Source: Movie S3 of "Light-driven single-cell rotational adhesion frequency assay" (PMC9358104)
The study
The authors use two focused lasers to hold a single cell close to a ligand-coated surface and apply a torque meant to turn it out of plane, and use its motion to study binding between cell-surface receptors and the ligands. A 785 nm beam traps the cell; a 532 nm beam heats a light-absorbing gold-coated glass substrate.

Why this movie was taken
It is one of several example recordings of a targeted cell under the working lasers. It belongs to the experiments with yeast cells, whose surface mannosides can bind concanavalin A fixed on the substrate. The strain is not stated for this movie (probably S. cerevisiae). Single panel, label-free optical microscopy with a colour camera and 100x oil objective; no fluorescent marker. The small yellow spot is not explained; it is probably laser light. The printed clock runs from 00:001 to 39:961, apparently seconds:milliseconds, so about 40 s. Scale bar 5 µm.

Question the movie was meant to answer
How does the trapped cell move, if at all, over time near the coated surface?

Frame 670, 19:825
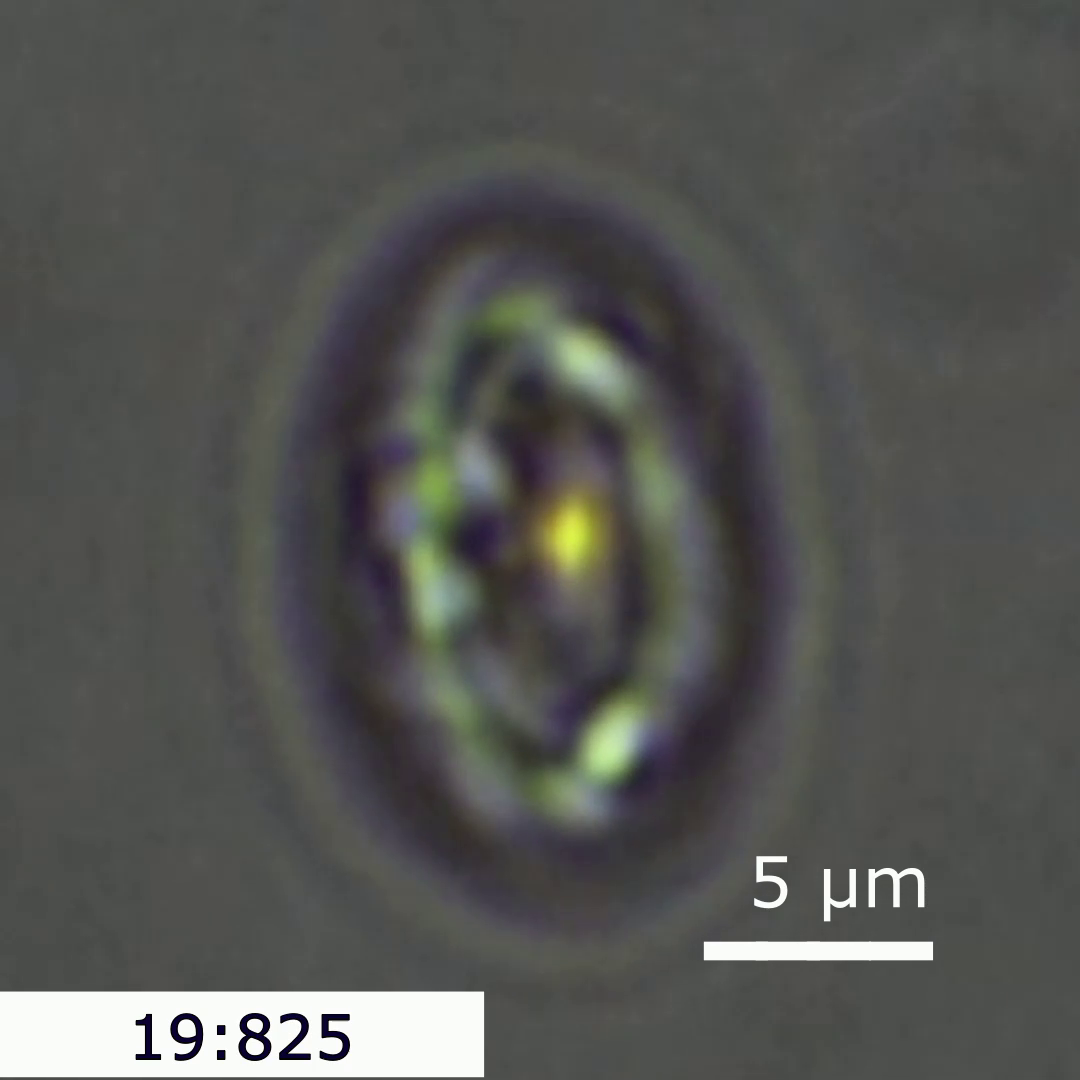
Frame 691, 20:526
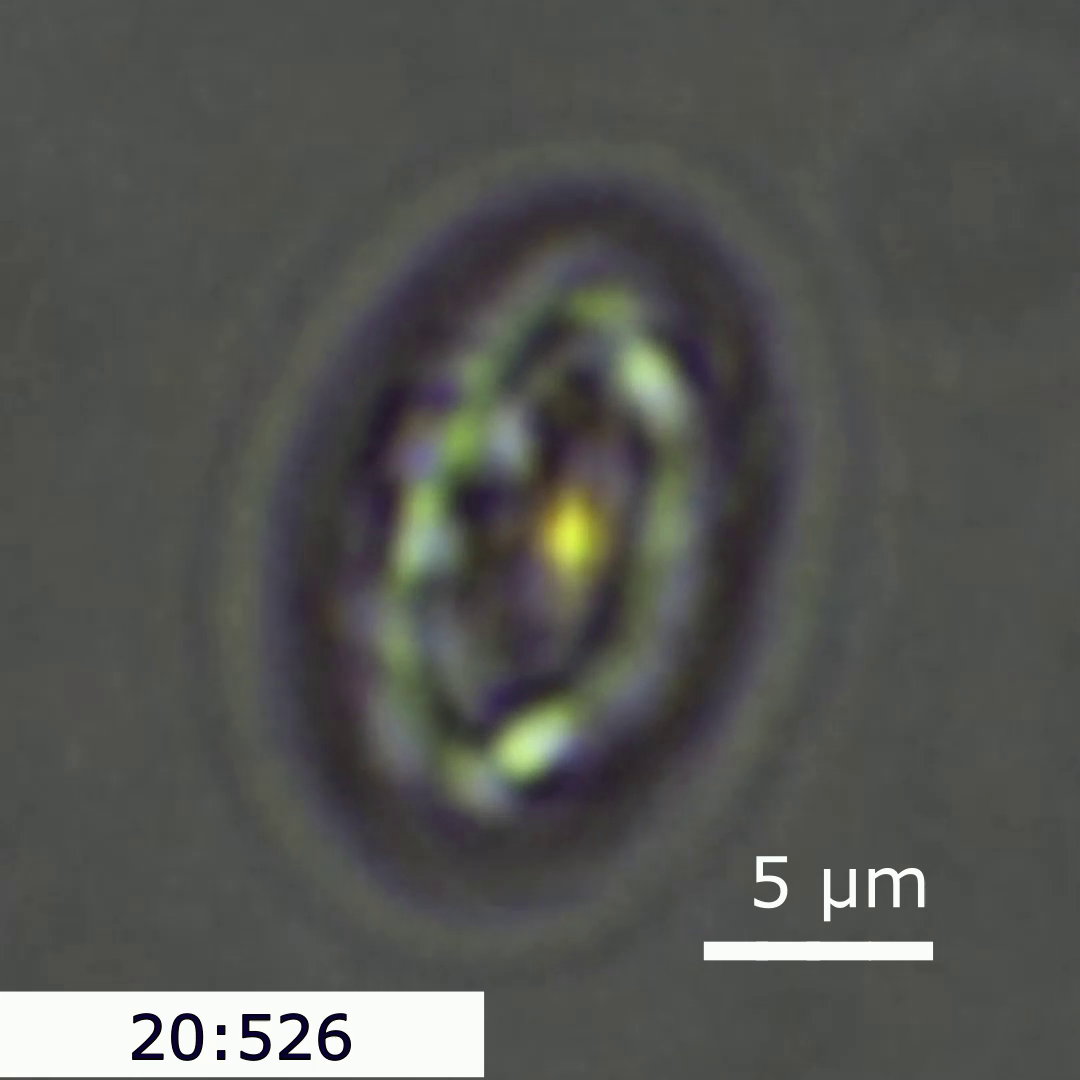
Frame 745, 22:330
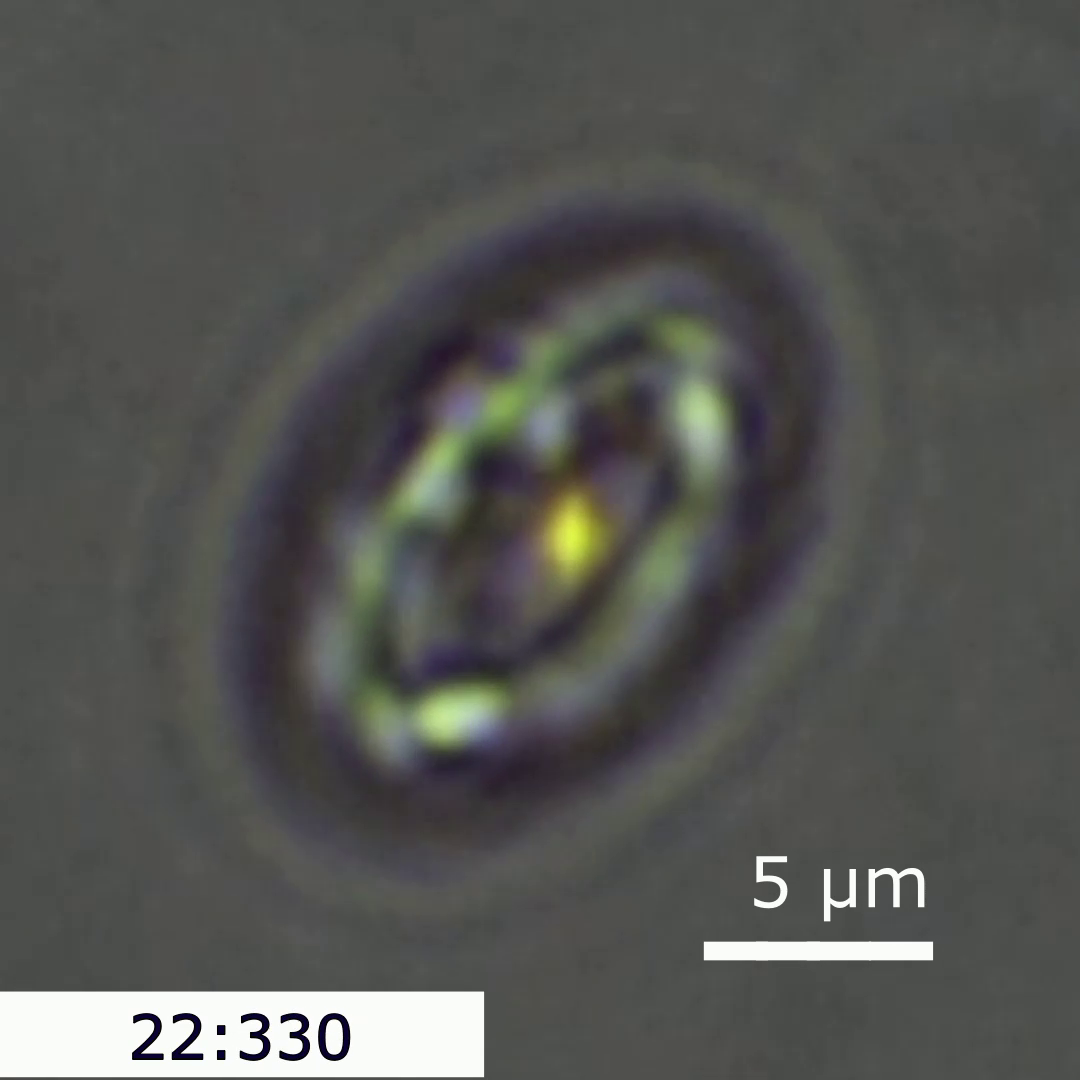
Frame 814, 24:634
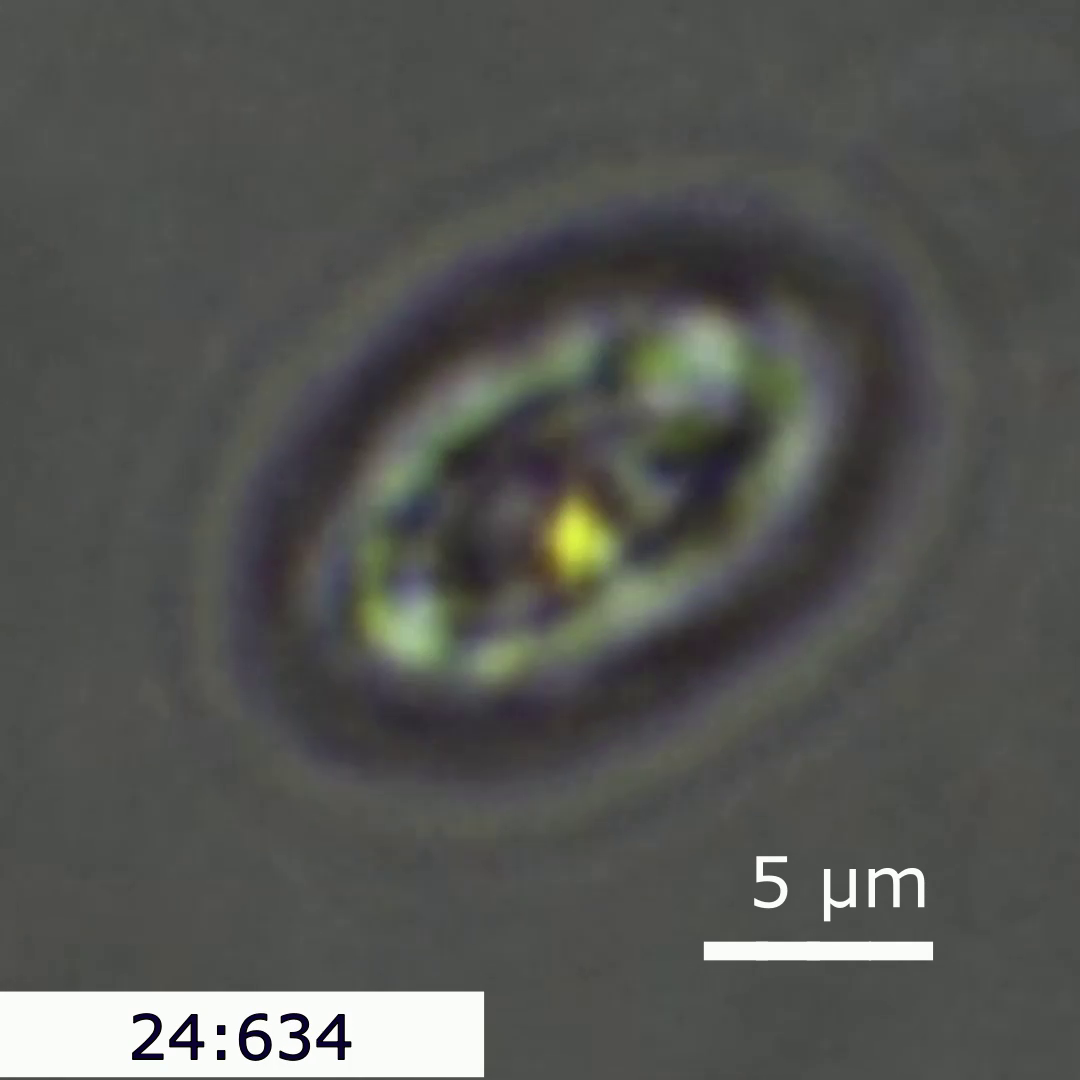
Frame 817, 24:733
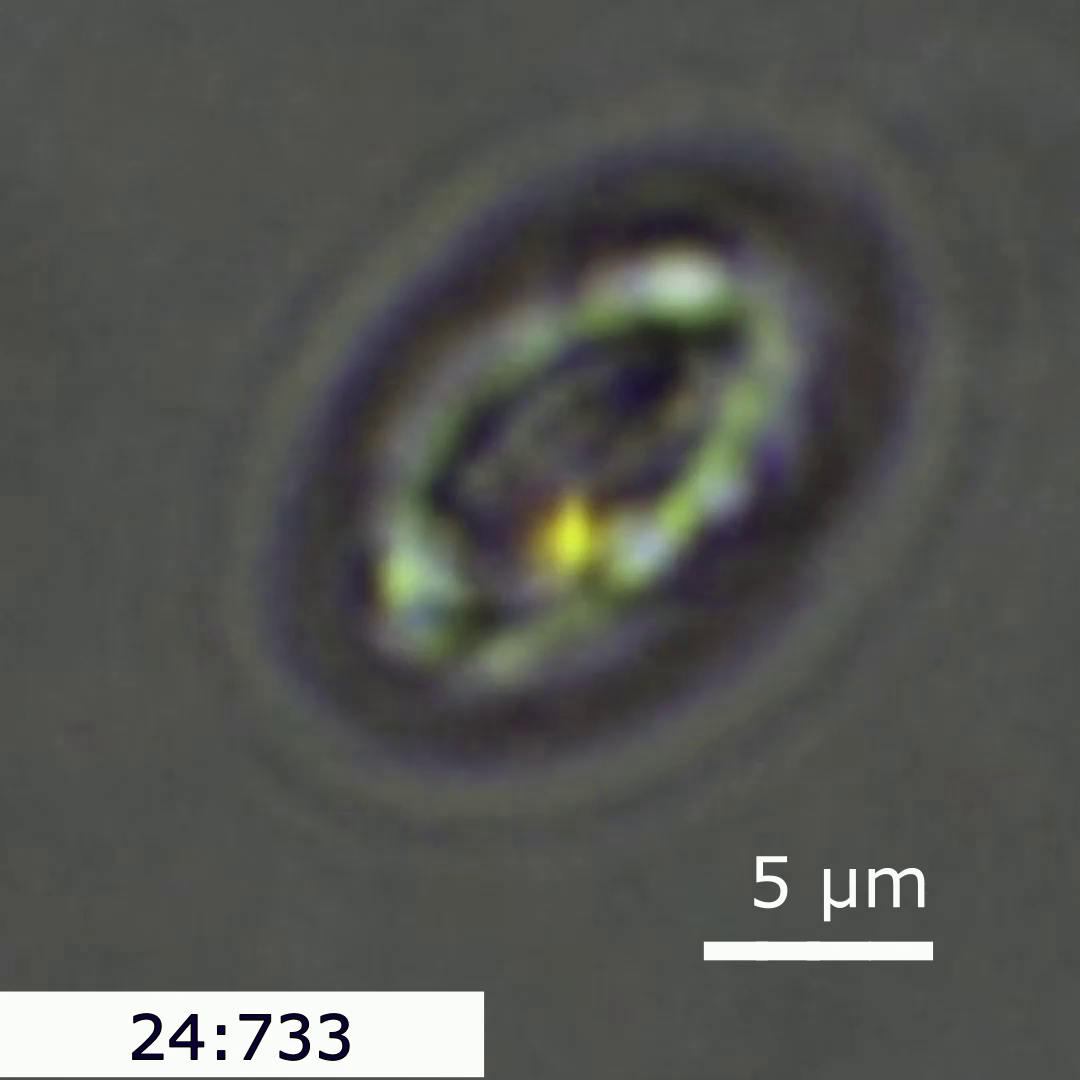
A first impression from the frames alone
The holds block rolling but leave the cell free to swivel about the beam. Seen: from 18:2 to 24:4 the cell shows one fixed face while its long axis turns roughly 80° in plane. From 26:3 it holds nearly the opposite face and again swivels by tens of degrees. The pivot lies near the laser spot, although the cell's centre is about 1 µm away. Inference: one degree of freedom is arrested while another is still driven. A very small patch of mannose-concanavalin A bonds under the beam could twist like a swivel joint yet resist rolling. A stable trap orientation with residual torque about the beam axis would look the same. A simple stopped-or-rolling readout would miss this state, and the swivel could report how far the contact patch extends.

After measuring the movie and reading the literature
Stuck yeast cell stops rolling, sometimes keeps turning
In 3 of 7 pauses longer than half a second, in two yeast cells driven by laser light, the cell stopped rolling on the coated surface but still turned flat on it by 27 to 77 degrees around a nearly fixed point close to the laser spot; the cause was not tested.

What cannot be tested comes first: no movie moves the beam during a stop or shows stops with free mannose or on a bare surface. The turn itself is measured; its cause is inferred.

A yeast cell held beside a laser on a concanavalin A surface rolls about its long axis at 1.3 Hz and stops repeatedly. In two of its four long stops it keeps turning flat in the image. From 18.4 to 24.3 s the long axis turns 77 degrees while the interior pattern in the cell's own frame hardly changes (correlation 0.97 or more). From 26.4 s it turns 57 degrees showing the opposite face, 178-180 degrees away in the roll cycle. The stop at 15 s shows no turn and the final stop little. In S6, probably a different ligand, one of three stops turns 27 degrees. So large turns occur in 3 of 7 stops, in two cells; the first reader's general title is too wide.

In both large S3 turns the motion is a clean turn about one point, with 0.6-0.8 pixel residual (13-17 nm), 0.17 and 0.38 um from the spot and about 0.7 um beside the long axis. In S6 the pivot is 0.31 um from the spot; its two small turns give distant, poorly constrained pivots.

The turn is not itself a sign of adhesion. Four of four rolling cells turn in plane without a stop, S4 at about 23 degrees per second. Trap and flow therefore supply a turning torque anyway. The large turns slow to plateaus, as a restoring torque would give, but a late turn in one stop and a turn back in the other do not fit one resting angle.

What blocks rolling is probably bonding: four stops use four faces, and free mannose suppresses stops in Fig. 4a. Given bonds and a fixed pivot, they are either few and near the pivot, like a swivel, or they slide under the cell. Against the swivel: the cell keeps almost the same sideways distance from the beam while rolling, so the trap alone may set the pivot, and a lying ellipsoid should touch under its axis. A slight drift in face correlation leaves room for creep. I give the swivel joint 40%.

The paper reports the stops but codes them as rotation or adhesion; the text and figures I examined do not describe the turn. Fig. 2 and the supplementary images were not opened. The nearest opened paper, PMC13381599, shows the same rolling without adhesion. Turning about a small tether is a known kind of motion. What is left is modest: a binary readout hides a second motion that might bound the contact patch.

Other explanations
1. Trap-only lock without bonds, about 22%. For: near-beam pivot in 3 of 3 large swivels (0.17, 0.38, 0.31 um); same sideways offset rolling and held; plateaus. Against: four faces held rather than one or two; S4 never locks in about 40 s (its surface treatment is not stated); mannose control of Fig. 4a; during rolling no face has its own in-plane velocity (-1.0 to +3.0 deg/s, sem 2-4), though 10 Hz sampling makes this weak.
2. Sliding or re-forming bonds under the cell centre, about 22%. For: a lying ellipsoid should touch under its long axis, not at the pivot; the face correlation in the 18.4 s hold drifts from 1.00 to about 0.97, and its correlation with the final face rises slightly from about 0.43 to 0.46, so a slight roll creep is possible. Against: one fixed pivot to 13 nm.
3. Artefact, under 3%: interior features turn rigidly with the outline. Stage motion was not excluded, but would not turn the cell.
4. Elastic recoil of a twisted bond cluster, under 5%: the 18.4 s turn starts slowly and speeds up, and exponential recoil fits worse; in the final hold the two laws fit equally (2.33 deg).

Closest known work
Nearest opened: PMC13381599 (passages read): ellipsoidal yeast beside one Gaussian spot rolls about its major axis by thermo-osmotic torque, and can be reoriented. Same rolling mode; surface chosen to avoid adhesion, so no hold. What is left as new: roll stopped while in-plane turning goes on, about a fixed point, in one adhesion event.
PMC9358104 (source, read): same cell; holds reported, turn not described.
PMC10189788 (passages read): review from the same group, separates in-plane from out-of-plane rotation and reproduces this assay; no roll-locked turn in passages read.
PMC5349612 (keyword search only, no match): rotation tracking of flow-driven rolling cells to map adhesion.
PMC4474963, PMC4256016, PMC2787012: not opened, abstracts only.
Tethered bacteria turning about one attachment point: recalled, established knowledge, not tested here.

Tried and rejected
Repeated or spliced frames: rejected. Stage motion by background registration: unusable, correlations 0.5-0.89 with scattered shifts. Face-specific in-plane torque while rolling: none detected, weak test. S6 pivots for the 10 and 8 deg holds: 1.1 and 0.66 um from the spot, residual 1.42 against 2.31 px and 0.98 against 1.09 px for a fixed centroid, so barely constrained and no support. S4 rolling-swivel pivot: 0.2-0.5 um from the spot with 8.7 px residual, rough only; it shows that a near-beam pivot does not need a hold. Position noise (1.9-3.9 px rolling, 0.4-0.9 px held) cannot tell trap from tether. S2 was judged by outline angle only. One tracking run gave no output and was repeated. Decisive tests that cannot be run on these files: moving the beam in a hold, mannose or bare-surface holds, ligand density series.

